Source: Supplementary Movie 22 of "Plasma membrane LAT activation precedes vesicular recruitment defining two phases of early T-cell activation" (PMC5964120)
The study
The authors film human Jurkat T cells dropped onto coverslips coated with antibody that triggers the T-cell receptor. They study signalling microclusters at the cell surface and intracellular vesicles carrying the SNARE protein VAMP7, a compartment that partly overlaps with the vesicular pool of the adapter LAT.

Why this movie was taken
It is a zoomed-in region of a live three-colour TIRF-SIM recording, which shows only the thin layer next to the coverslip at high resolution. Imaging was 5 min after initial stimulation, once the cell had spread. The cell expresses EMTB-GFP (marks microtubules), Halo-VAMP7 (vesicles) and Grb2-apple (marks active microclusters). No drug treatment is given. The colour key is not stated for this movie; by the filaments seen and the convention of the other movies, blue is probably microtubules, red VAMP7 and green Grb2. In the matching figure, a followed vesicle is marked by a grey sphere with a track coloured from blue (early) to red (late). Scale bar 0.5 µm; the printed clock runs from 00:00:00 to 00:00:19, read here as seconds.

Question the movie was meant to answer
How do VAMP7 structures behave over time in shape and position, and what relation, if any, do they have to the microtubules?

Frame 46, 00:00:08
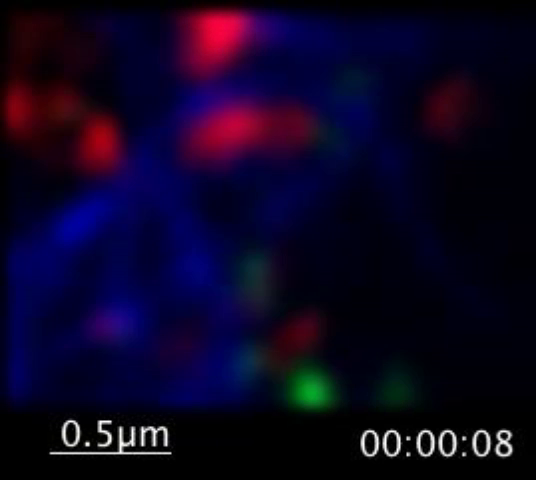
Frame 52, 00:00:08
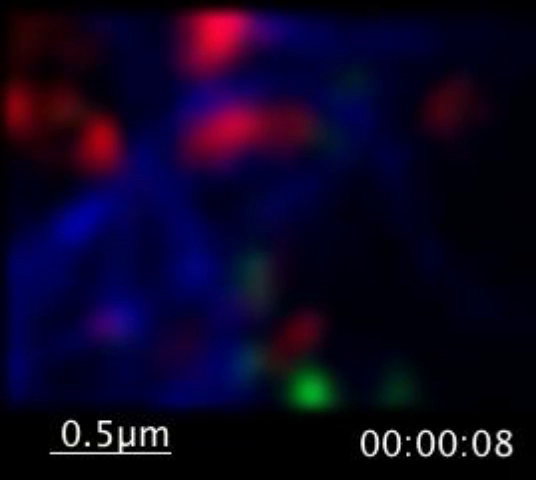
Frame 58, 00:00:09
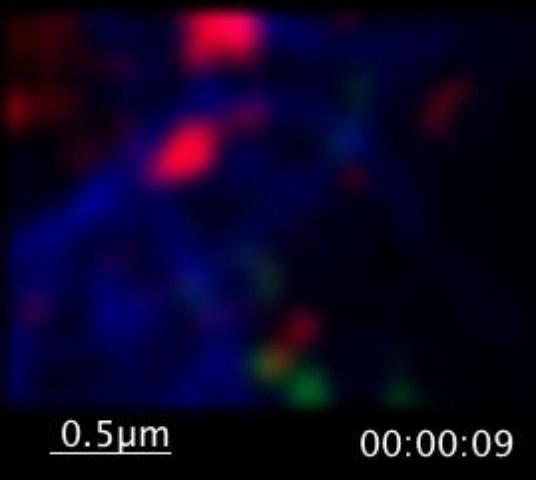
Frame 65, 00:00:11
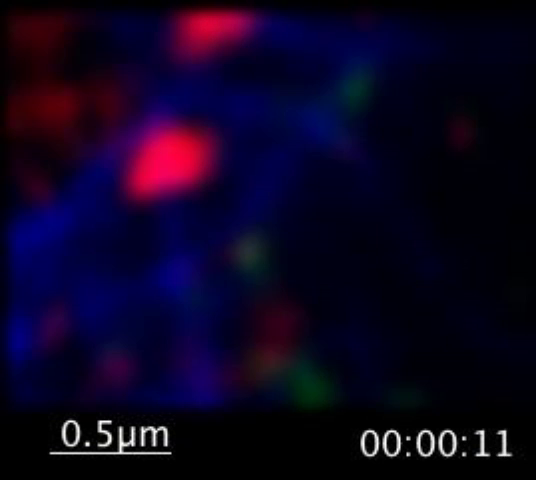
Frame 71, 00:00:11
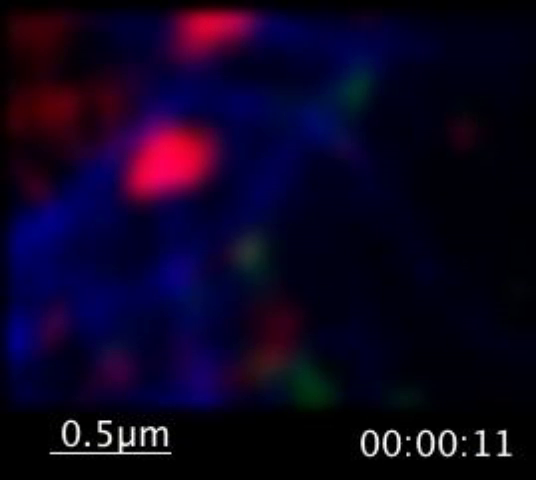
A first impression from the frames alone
The VAMP7 body overshoots a pre-existing microtubule junction, recoils to it and is held there. Seen: at 8 s two microtubule limbs already converge at an apex ahead of the body. At 10 s the front extends past it along one limb. At 11 s the body draws back to within roughly 0.1 µm of the earlier apex and stays near there until 19 s. The notes treat the recoil and the hold separately; the apex was visible before arrival and may explain both. Established knowledge: cargo often pauses or switches tracks at microtubule intersections. Inference: motors engaged on two filaments, or a physical block, may hold the body.

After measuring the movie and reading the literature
A vesicle stalls near a moving microtubule crossing
In one event in one T cell, a VAMP7-carrying body ran along a curved microtubule, reached just past a visible fork, drew back about a tenth of a micrometre and then sat nearly still near the fork, but whether the fork caused the stop is untested and one of its filaments appeared to shift away while the body stayed.

This is one body in one cell, and the cause of its stop cannot be tested here: there is no depth information, no motor perturbation and no second untreated cell with labelled microtubules. What can be checked is the motion.

A VAMP7 body runs along a curved microtubule toward a fork already visible at 8 s. Only 19 real time points lie behind the 121 frames. The body moves 210-358 nm per point, reverses by 133 nm at 11 s and then moves 7-44 nm per point. It stays 0.11-0.19 µm from the old fork, close but mostly farther than the reader stated.

The draw-back is real for the bright core: at the two higher thresholds both edges return by about 110-125 nm. At the two lower thresholds a faint tail makes the rear look stationary. Whether that tail is part of the body or a neighbour is unresolved, so neither a rigid recoil nor an anchored stretch is proved.

The fork does not stay as it was. The lower filament slides left and a gap appears beneath the body, which remains and rises with the arch. A continuing grip by both filaments therefore lacks support, although the lower filament may merely have left the thin imaged layer. The reader's refutation required both filaments to leave; only one appeared to.

Closeness to a fork is weak evidence in this network: 48% of detected filament length lies within 150 nm of a branch point. In the whole-cell movie, ordinary steps were no shorter near branch points. Fast arrivals stopped in 20 of 33 cases near branch points and 13 of 32 elsewhere, p=0.139. This leans toward the junction idea without establishing it. There is no independent repeat: Movies 21 and 23 are the same cell, and the nocodazole movie shows mostly still VAMP7, so stillness does not need a fork.

The paper plots this track in Fig. 5h, including the hook, then shows it travelling on and looping. It reports the shape change and track switching; I found no junction claim. Clocks and the figure scale bar disagree, so speeds are provisional.

Pausing and reversing at crossings is established for endolysosomes (PMC5482975). My reading is an ordinary pause with a short reversal, about 0.5; junction capture about 0.25. What is left as new is a single T-cell example.

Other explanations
1. Junction capture or steric block (first reader's view). For: fork seen first; core draws back to near it; 20/33 against 13/32 is in the predicted direction; crossings pause endolysosomes. Against: p=0.139; medians of all steps do not differ (35 against 36 nm); 48% of detected filament length in this cell lies within 150 nm of a branch point; second limb shifts while the body stays. The fork could still have started the pause. About 0.25.
2. Tethering at the membrane or a microcluster. For: the paper reports longer dwell at microclusters. Against: the channel taken as Grb2 is only 1-5 grey levels inside the body. About 0.1.
3. Change of height in the TIRF layer, or merging with the faint tail if it is another object, shifting the centroid. For: red signal rises 556, 851, 970 at t8-t10. Against: body stays bright and compact to the end. About 0.15.
4. Drift or spliced frames: not supported; constant registration offset and real change at each time point.

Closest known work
Nearest opened: PMC5482975. Endolysosomes in cells pause at microtubule intersections when their size is comparable to filament spacing; it cites its group's earlier work (Bálint 2013, not opened; not found) for pass, pause, switch and reverse at intersections; pauses about 6 s. Same: pause and reversal near a crossing. Differs: stabilised microtubules, 3D super-resolution, many events; here one VAMP7 body, moving filaments, no depth. Left as new: only the single T-cell VAMP7 example, with the filament shifting away during the pause.
PMC5964120 (source, opened): same event, shape change and track plotted; no junction claim found.
PMC7916135 (opened by keyword): VAMP7 and LAT at the synapse by TIRF every 5 s; no junction result in the passages read.
Abstract only: PMC10662051 (opposing motors alone give pauses and reversals); PMC3573032 (modelled switching at intersections).

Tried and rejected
Front-only retraction: rejected as a firm claim, because at thresholds 110 and 150 both edges of the core move back equally.
Cell-wide test in Movie 21, network one time point before arrival: median next step 35 nm near branch points (n=415), 36 nm on filament away from them (n=289), 32 nm off microtubules (n=429), p=0.45 junction against filament. After steps above 100 nm, next step below 60 nm: 20/33 junction, 13/32 filament, 13/27 off, p=0.139. The tracker does find the Movie 22 pause (27, 34, 11, 36 nm). One cell, over-detected branch points, non-independent steps: a real junction effect (61% against 41%) is not ruled out. A check crashed after its first threshold, so higher thresholds are untested. A check gave no output; replaced by checks. Junction fits after t10 rejected.
Not runnable here: junction against filament pauses across many cells, 3D depth, motor perturbation.

